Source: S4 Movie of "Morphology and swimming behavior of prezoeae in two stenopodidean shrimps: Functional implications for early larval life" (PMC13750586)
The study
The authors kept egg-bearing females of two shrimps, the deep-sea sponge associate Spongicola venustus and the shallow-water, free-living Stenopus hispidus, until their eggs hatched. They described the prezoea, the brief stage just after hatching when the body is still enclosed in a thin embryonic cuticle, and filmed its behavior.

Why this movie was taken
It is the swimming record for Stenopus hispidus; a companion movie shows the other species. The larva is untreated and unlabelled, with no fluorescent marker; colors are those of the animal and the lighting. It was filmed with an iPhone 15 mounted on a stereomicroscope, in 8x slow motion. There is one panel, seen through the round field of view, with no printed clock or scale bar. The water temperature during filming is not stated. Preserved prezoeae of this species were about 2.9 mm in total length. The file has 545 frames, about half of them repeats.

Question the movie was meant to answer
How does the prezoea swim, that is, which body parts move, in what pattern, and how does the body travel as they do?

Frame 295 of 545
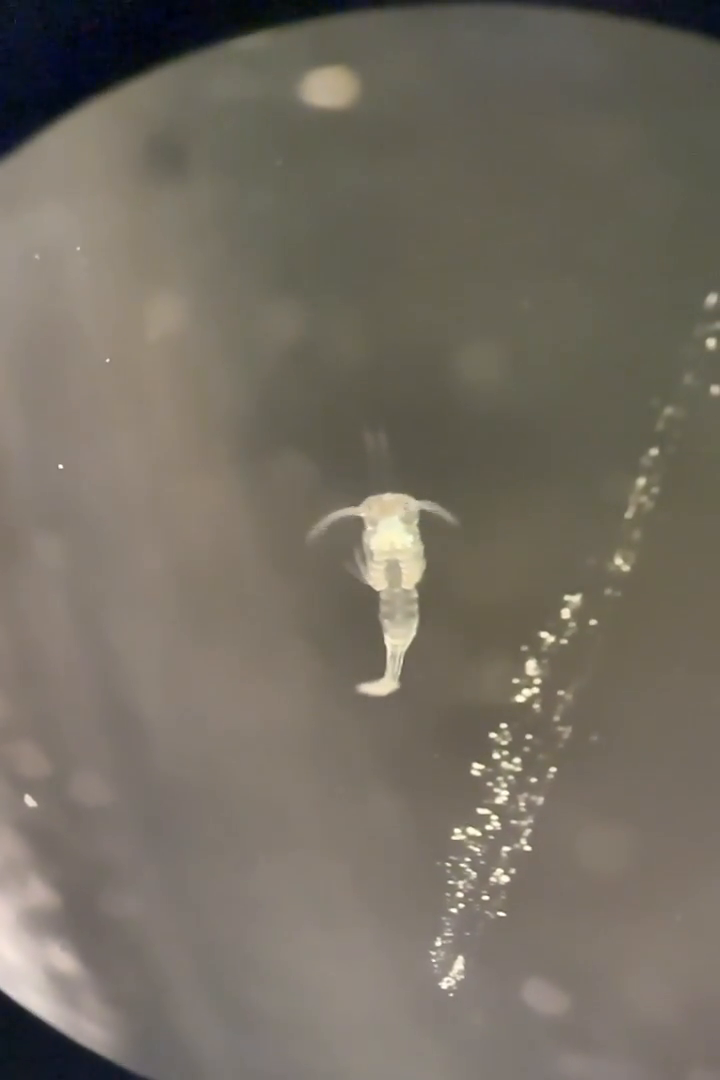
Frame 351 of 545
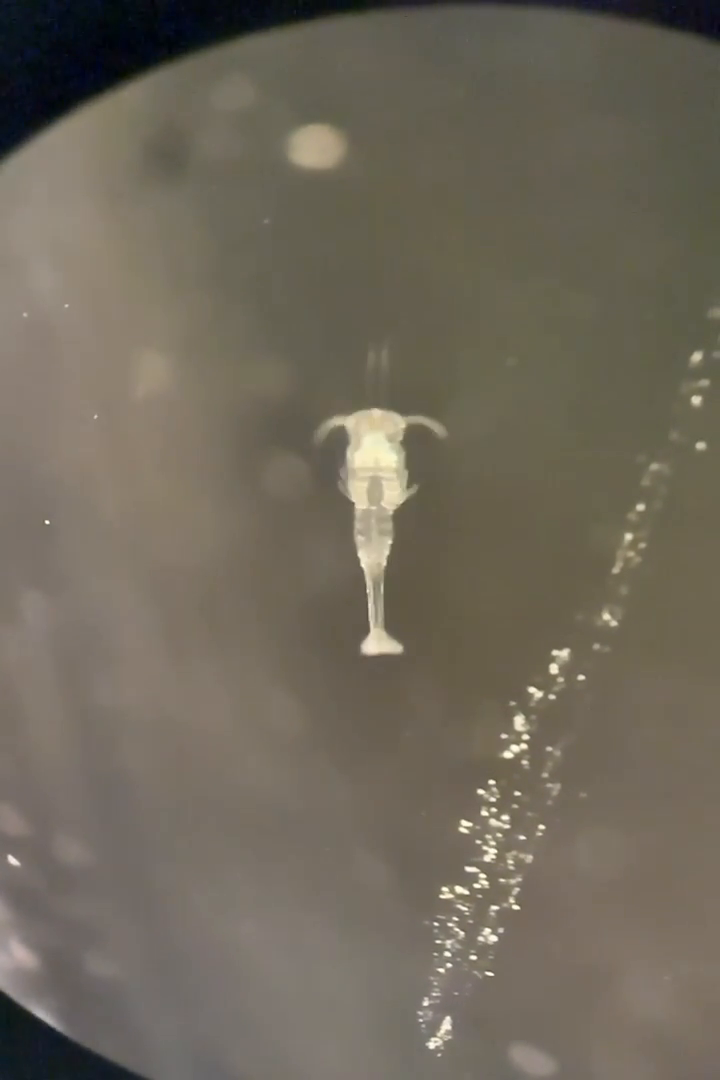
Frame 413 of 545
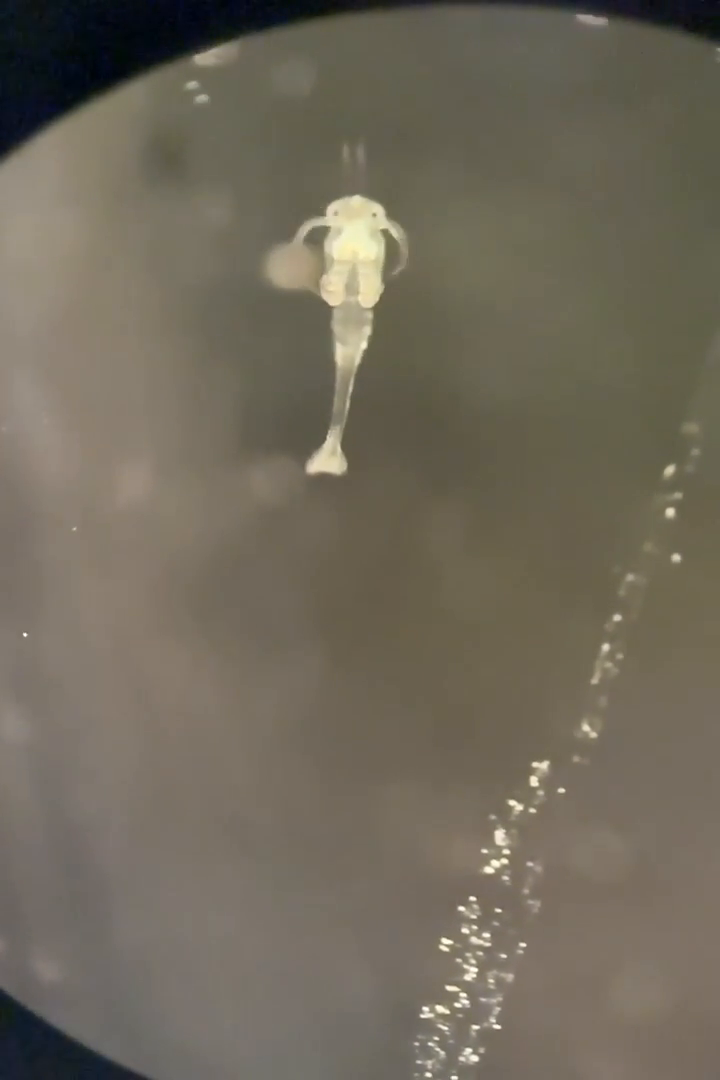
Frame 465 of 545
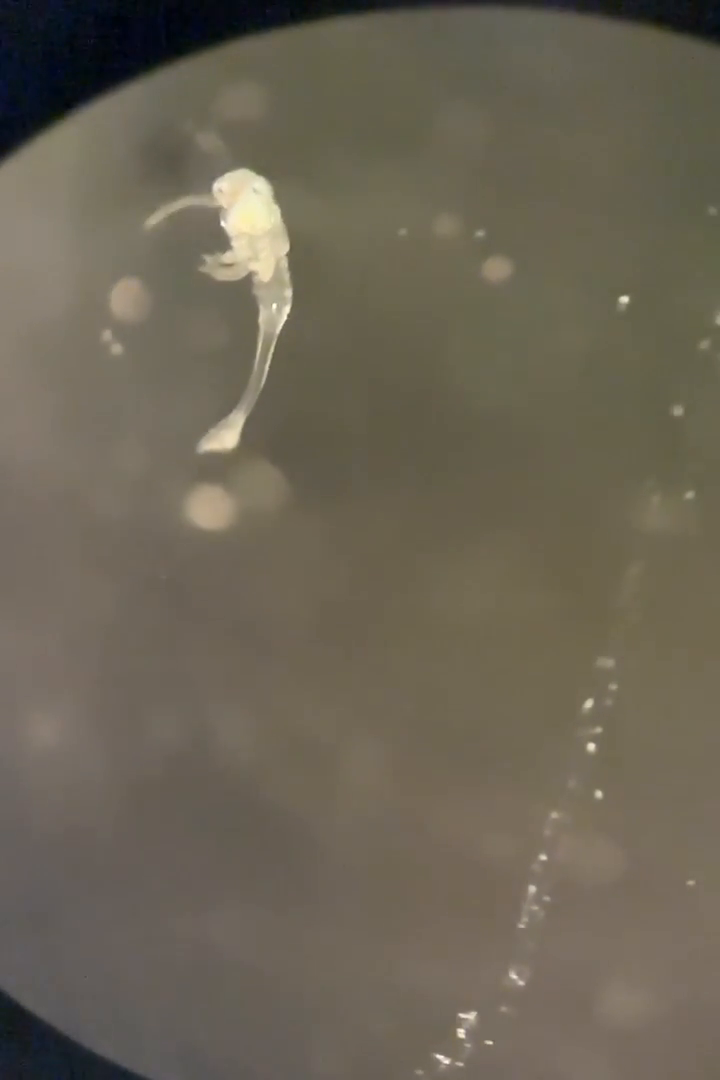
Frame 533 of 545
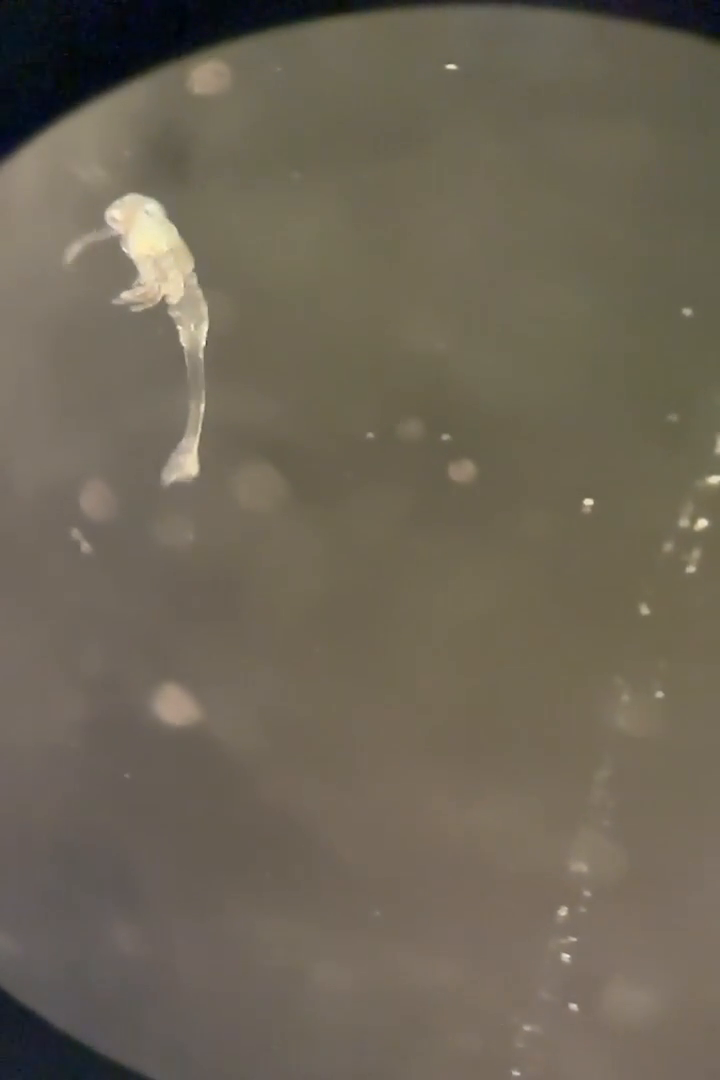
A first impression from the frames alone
Larva switches from halting to fast swimming by lengthening the stroke, not by beating faster. Seen: up to about frame 310 a sweep gains from almost nothing to about a fifth of body length. From about 320 to 475 each sweep gains about 20-30%. The beat interval stays at 13-14 frames while the apparent arc grows from roughly 60 to 110 degrees, with antennae hooked beside the thorax at stroke end (374, 413). Inference: speed may be set by amplitude at a nearly fixed rhythm, as if a steady pattern generator drives variable muscle recruitment. Pitching into the viewing plane could exaggerate both arc and travel, since the body also looks longer then.

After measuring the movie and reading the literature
One shrimp hatchling's faster swimming has wider strokes
In one filmed hatchling of a banded coral shrimp, a change from slow to roughly four times faster swimming came with antennal sweeps through almost twice the angle and a beat rate about a tenth higher, but one camera and one animal cannot prove that the wider sweeps caused the speed.

A prezoea has one working pair of oars, the second antennae, because its thoracic legs are still wrapped. Can it vary its effort? In this one Stenopus hispidus larva the stroke does change, but three tests that would settle why are missing: three-dimensional arcs, a second larva, and muscle recordings. A fourth, whether speed follows amplitude beat by beat, failed within the slow phase (rho 0.13, n=20) and was inconclusive within the fast phase (0.48, n=9).

The contrast between phases is nevertheless clear. The operator moved the dish to follow the larva, which exaggerates the early halting. With that removed, 9 of 9 late beats travel farther than 11 of 11 early beats, 0.23 against 0.06 body lengths, and speed rises 4.25-fold. Left excursion rises from 38 to 69 degrees with no overlap; right from 44 to 75, with one early beat overlapping. By frame 362 the antennae curl back beside the thorax.

The rhythm is not fixed. The interval falls from 14.2 to 12.8 frames. Power-stroke duration does not change detectably; the pauses shrink. Among beats of 12-14 frames, 8 against 8, arc and travel still separate, so I judge excursion the larger contributor, at about 0.65. Against this, over 29 beats frequency tracks speed as well as excursion does (0.73 and 0.69), and excursion times frequency gives under half of the speed gain.

Nor is it a clean single switch. Of 20 beats before frame 310, 2 were also fast, one with modest excursion. Wide left strokes at 98-154, with the right antenna nearly still, gained little forward while the larva turned. Per-beat tracking there is noisy.

Pitch remains a serious rival. The larva looks shortest near frame 300. The contrast survives at matched apparent length, but with only 3 against 5 beats, and one camera cannot tell head-up from head-down. Tail straightening around 320-340 may cut drag.

The other species' movie shows no switch and no link between excursion and speed (rho 0.11, n=43). The other S. hispidus movie was too sparse and unfocused.

The paper's text calls the stroke relatively small and rigid and gives no rates or gait change. I could not see Fig 6, which shows this experiment. Stroke angle as one lever of speed is known in mantis shrimp; barnacle nauplii of two species differ mainly in frequency. What is left as new is one animal's record. A pattern generator driving variable recruitment is untested.

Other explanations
1. Dish panning. FOR: dish moved throughout and explains part of the halting. AGAINST: a nearly 4-fold difference in travel remains after correction, and excursion is measured in body axes. About 0.05 as a full explanation.

2. Pitch, roll or foreshortening. FOR: apparent length is about 202 px near frame 300 and about 275 px after 400. AGAINST: contrast stays at matched length, but only 3 vs 5 beats; early beats at 280-298 px are also slow (4 beats starting 154-197); excursion does not rise with apparent length (rho -0.15). Cannot be excluded: apparent length does not separate head-up from head-down, and pleon bending also shortens it. About 0.2 that it accounts for much of the contrast.

3. Frequency raised by dropping pauses. FOR: period 14.2 -> 12.8; within the slow phase speed follows frequency (0.69) and lack of holds; overall rho 0.73. AGAINST: beats of 12-14 frames still differ about 3-fold in travel. Real contributor; about 0.12 as the main one.

4. Pleonal posture or thrust. FOR: tail fan bent around 280-322, straight by about 340; the paper reports pleonal flexions giving brief accelerations. AGAINST: gain persists for 9 of 9 late beats and appears in the antennal power stroke (18 -> 52 px). Drag was not measured. About 0.1.

5. Uneven left-right strokes. FOR: beats at 98-154 with a nearly still right antenna gained little and the larva turned. AGAINST: both antennae beat in 210-310 and it is still slow. May explain some slow beats.

6. Contact with the debris strand. AGAINST: larva clear of it by about 218-234 (supplied frames) yet slow to 310; beat 85-98 beside it was fast.

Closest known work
Nearest opened: PMC10303694 (keyword passages), mantis shrimp pleopods: faster swimming through higher beat frequency, shorter strokes and partly larger stroke angle. Same: stroke angle as one speed lever in a rowing crustacean. Differs: five pleopod pairs, much larger animal, frequency prominent. It cites Ford et al. 2021 on speed through increased stroke amplitude (not opened).

PMC7671147 (opened by keyword passages), barnacle nauplii: difference between two species best explained by beat frequency (35.7 vs 11.4 Hz), antennal amplitude similar (94.8 vs 90.5 deg). Same: small larva rowing with head limbs. Differs: between species, and the opposite balance.

PMC3480368 (abstract only): copepod nauplii have a jumping and a slower swimming mode. PMC4254881 and PMC5963771 (abstracts only): crayfish swimmeret circuit, background only. Only the source paper came up for Stenopus prezoea swimming.

LEFT AS NEW: a within-clip record of changing antennal excursion and speed in one Stenopus prezoea; the principle is not new.

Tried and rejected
First segmentation returned nothing, presumably timed out; redone at half resolution. First dish tracking saturated late; redone with lag 3, then lag 1 after frame 380, correlation 0.80 at worst, 0.97 median. A check failed on syntax; redone as a check. Beat 399-411 excluded for a corrupted left angle (right antenna 77 deg, travel 0.27 BL, so its exclusion does not favor the claim). Beats after 449 excluded because the larva rolls. Early window begun at 150, after the one-sided strokes; the 9 beats before it are reported as counter-evidence where they are. No conversion to Hz or mm/s: file frame rate and scale not given. The background says about half the frames repeat; I found no exact duplicates, and each interval is uncertain by 1-2 frames. Searches on Daphnia and crayfish motor strength gave no direct match. Not run, calls used up: thorax-only pitch estimate, Fig 6, S1.

